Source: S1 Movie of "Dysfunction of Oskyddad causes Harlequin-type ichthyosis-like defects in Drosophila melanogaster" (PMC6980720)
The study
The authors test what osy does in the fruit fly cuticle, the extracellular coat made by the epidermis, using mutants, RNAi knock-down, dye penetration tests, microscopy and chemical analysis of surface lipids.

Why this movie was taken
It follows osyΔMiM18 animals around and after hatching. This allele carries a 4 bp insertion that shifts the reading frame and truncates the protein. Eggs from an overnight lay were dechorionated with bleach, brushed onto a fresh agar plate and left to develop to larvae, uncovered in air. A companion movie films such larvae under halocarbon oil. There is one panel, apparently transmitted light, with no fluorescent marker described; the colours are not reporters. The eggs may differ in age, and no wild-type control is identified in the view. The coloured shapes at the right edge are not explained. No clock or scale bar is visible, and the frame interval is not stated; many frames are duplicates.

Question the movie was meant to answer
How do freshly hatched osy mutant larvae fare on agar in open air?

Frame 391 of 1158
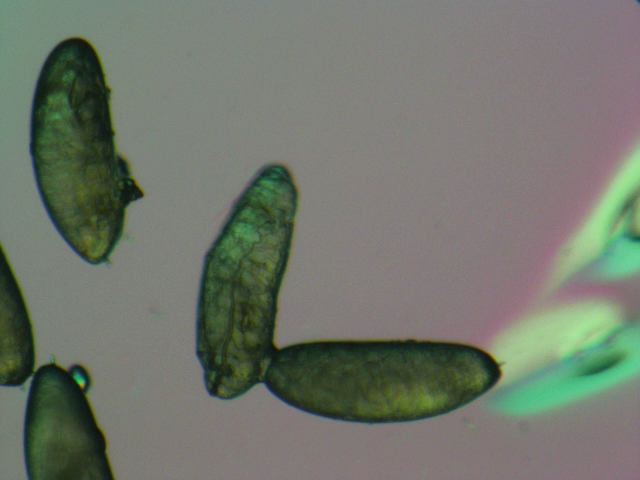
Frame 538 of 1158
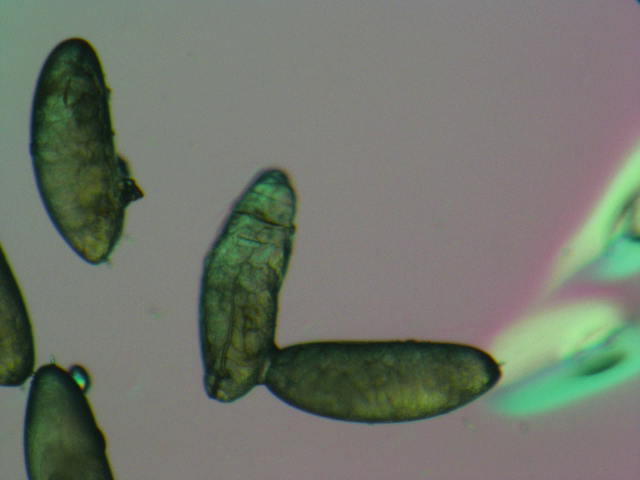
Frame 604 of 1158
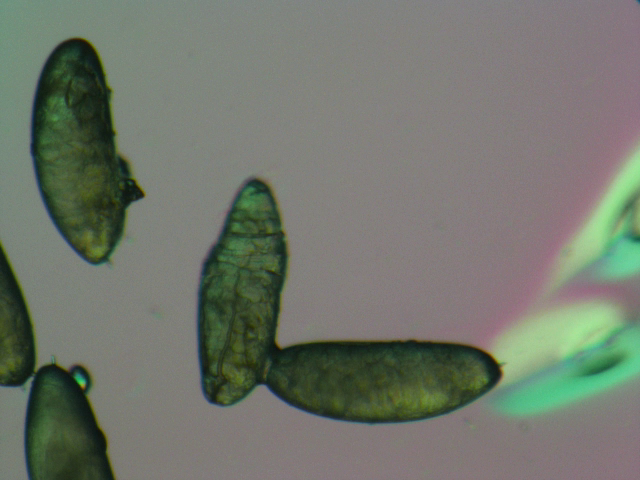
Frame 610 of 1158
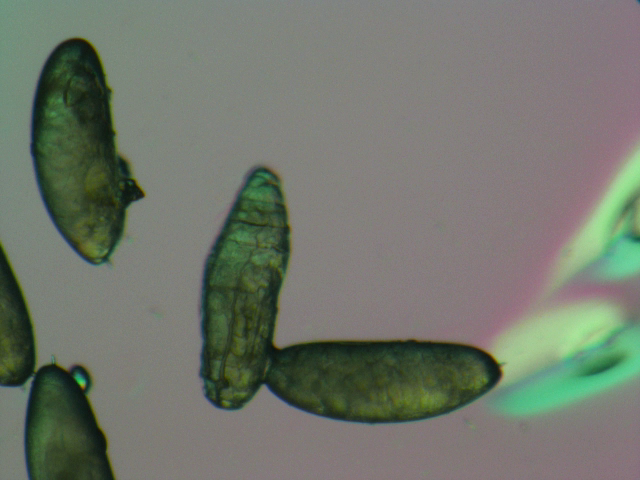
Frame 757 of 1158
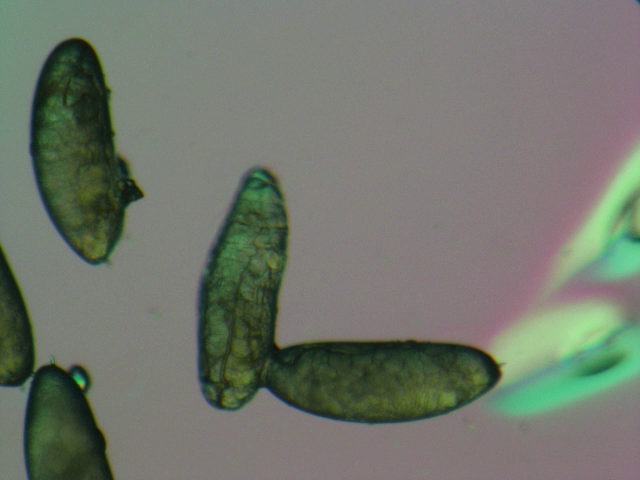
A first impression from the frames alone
Movement fails long before visible deflation. Seen: the push-and-withdraw cycle stops by about 391, while trunk width and silhouette hold until about 757; narrowing then takes only about 75 frames. Established: body fluid is the larva's skeleton, so simple drying should weaken pushes as volume falls. Inference: either thickness, hidden in this view, falls first, or muscle drive fails first through ion imbalance, fatigue or injury. The sudden contraction and push at 604-610 shows that the muscles could still work well into the quiet, which favours reduced drive over lost ability.

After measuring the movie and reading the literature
Mutant fly larva stops moving, then visibly collapses
In one filmed fly larva with a leaky skin, body movement winds down to near stillness well before the outline abruptly narrows, but thickness was not measured, so this does not show whether drying or failing nerves and muscles comes first.

What cannot be tested comes first: there is one hatching larva in air, no side view, no wild-type larva in air and no clock. The cause of the quiet is therefore open.

The order of events is real in this 1 larva. It lacks Osy, so its cuticle is leaky. Local movement falls from a median of 12.0 before frame 391 to 1.73 afterwards, against a flat background. Trunk widths hold until about 757, then the outline loses about 5% of its area by 800-830. A strong contraction interrupts the quiet at 603-611.

Three details change the meaning. First, movement winds down: head excursions shrink from 31 to 8, 6 and 1 pixels between frames 271 and 390, and tail strokes last to about 389. Second, shape is not constant beforehand: the rear trunk narrows from 98 to 85 pixels during pumping, though posture and egg cover confound this. A crease is visible in the quiet, but its measured contrast was equally high before the quiet, so it is not firm evidence of early drying. Third, narrowing is a poor marker of deflation: the middle darkens (0.739 to 0.840), the edge wrinkles, and the body then slowly widens.

The animal was alive in the quiet. Small contractions in the gut region wane from 20 to 18 to 8 of 84 tiles, then to none, while background tiles never respond and a living egg goes on moving. This does not separate weak drive from low pressure.

In the one oil movie the same mutant never falls quiet: 0 of 576 frame pairs. Oil also restores survival in knock-down larvae. That ties the outcome to air. Against hidden thinning, mid-body optical density does not change across 391-757 (0.754 to 0.752), though posture affects density too much for a verdict.

Wild-type hatchlings are often immobile as well, and an unhatched neighbour pauses for 22-78 frames, so an ordinary pause may explain part of the quiet.

The paper already says mutants 'hatched, immobilized, flattened and died' and stop and flatten at about 15 minutes. Its time series, apparently filed under S2, shows a mutant looking wider and clearer from five minutes, so plan width is not a fluid gauge.

I favour progressive drying (60%) over a normal pause (15%), early drive failure (15%) and trapping (10%). What remains new is descriptive: the interval between stopping and narrowing, the waning gut movements, and narrowing followed by widening, seen once.

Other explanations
1. Ordinary pause after or between hatching strokes (about 15%). For: the source says wild-type hatchlings are often immobile before crawling, and its control panel holds nearly one pose; the one unhatched neighbour measured has five quiet runs of 22, 78, 74, 54 and 76 frames. Against: the central quiet of 391-603 is 2.7 times the longest of these and ends in only one burst and a twitch; but a neighbour still in its egg is a weak control. Not excluded for the early quiet.
2. Nerve or muscle drive fails first, through ions, fatigue or injury: the first reader's preference (about 15%). For: optical density and widths show no loss in 391-757; the burst and twitch show remaining contractility. Against: a partly deflated larva can also contract; no drive, ion or fluid measurement; drying could itself cause loss of drive.
3. Mechanical trapping by egg cover, agar or the touching egg (about 10%). For: pale film at the tip in 67-293, contact with the neighbouring egg throughout. Against: tail and head shift at 603-611.
4. Camera or editing artefact: rejected. Background is flat and the neighbours keep moving.

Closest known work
Nearest: PMC6980720 (source, opened): same mutant and movie; reports stopping with flattening and rescue by oil. It places both at about 15 min without kinetics. Left as new: only the timing between stopping and narrowing, waning gut-region contractions in the quiet, and narrowing followed by widening, all in 1 larva. PMC12578276 (opened in passages): review; Snu and Osy mutants desiccate and die; nothing on movement timing. PMC3616270 (opened in passages): newly hatched wild-type larvae crawl and often pause; not drying. PMC5579280 (opened; passages searched had nothing on drying): locust chill coma starts with neural shutdown (abstract), an analogue for rival 2 caused by cold. PMC9199175 and PMC11177778: not opened, abstracts only; larval and hydrostatic mechanics.

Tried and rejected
My first reading that the gut was silent after 563 came from one fixed patch and was wrong: the burst displaced the gut. Tiling the whole posterior half shows waning, with 8 of 84 tiles still active at 615-705. Optical density as a thickness gauge: dominated by posture. Crease contrast as an early drying marker: equivocal, because the value before the quiet was as high. Exact-duplicate removal: no kept frames were identical. First large-array scripts failed for memory. Ellipse tracking in S2 sometimes picked eggs; replaced by local motion and repeated after registration. Frames to minutes: no clock. Searches for drying-induced immobility and post-hatching pauses found nothing closer than the source.

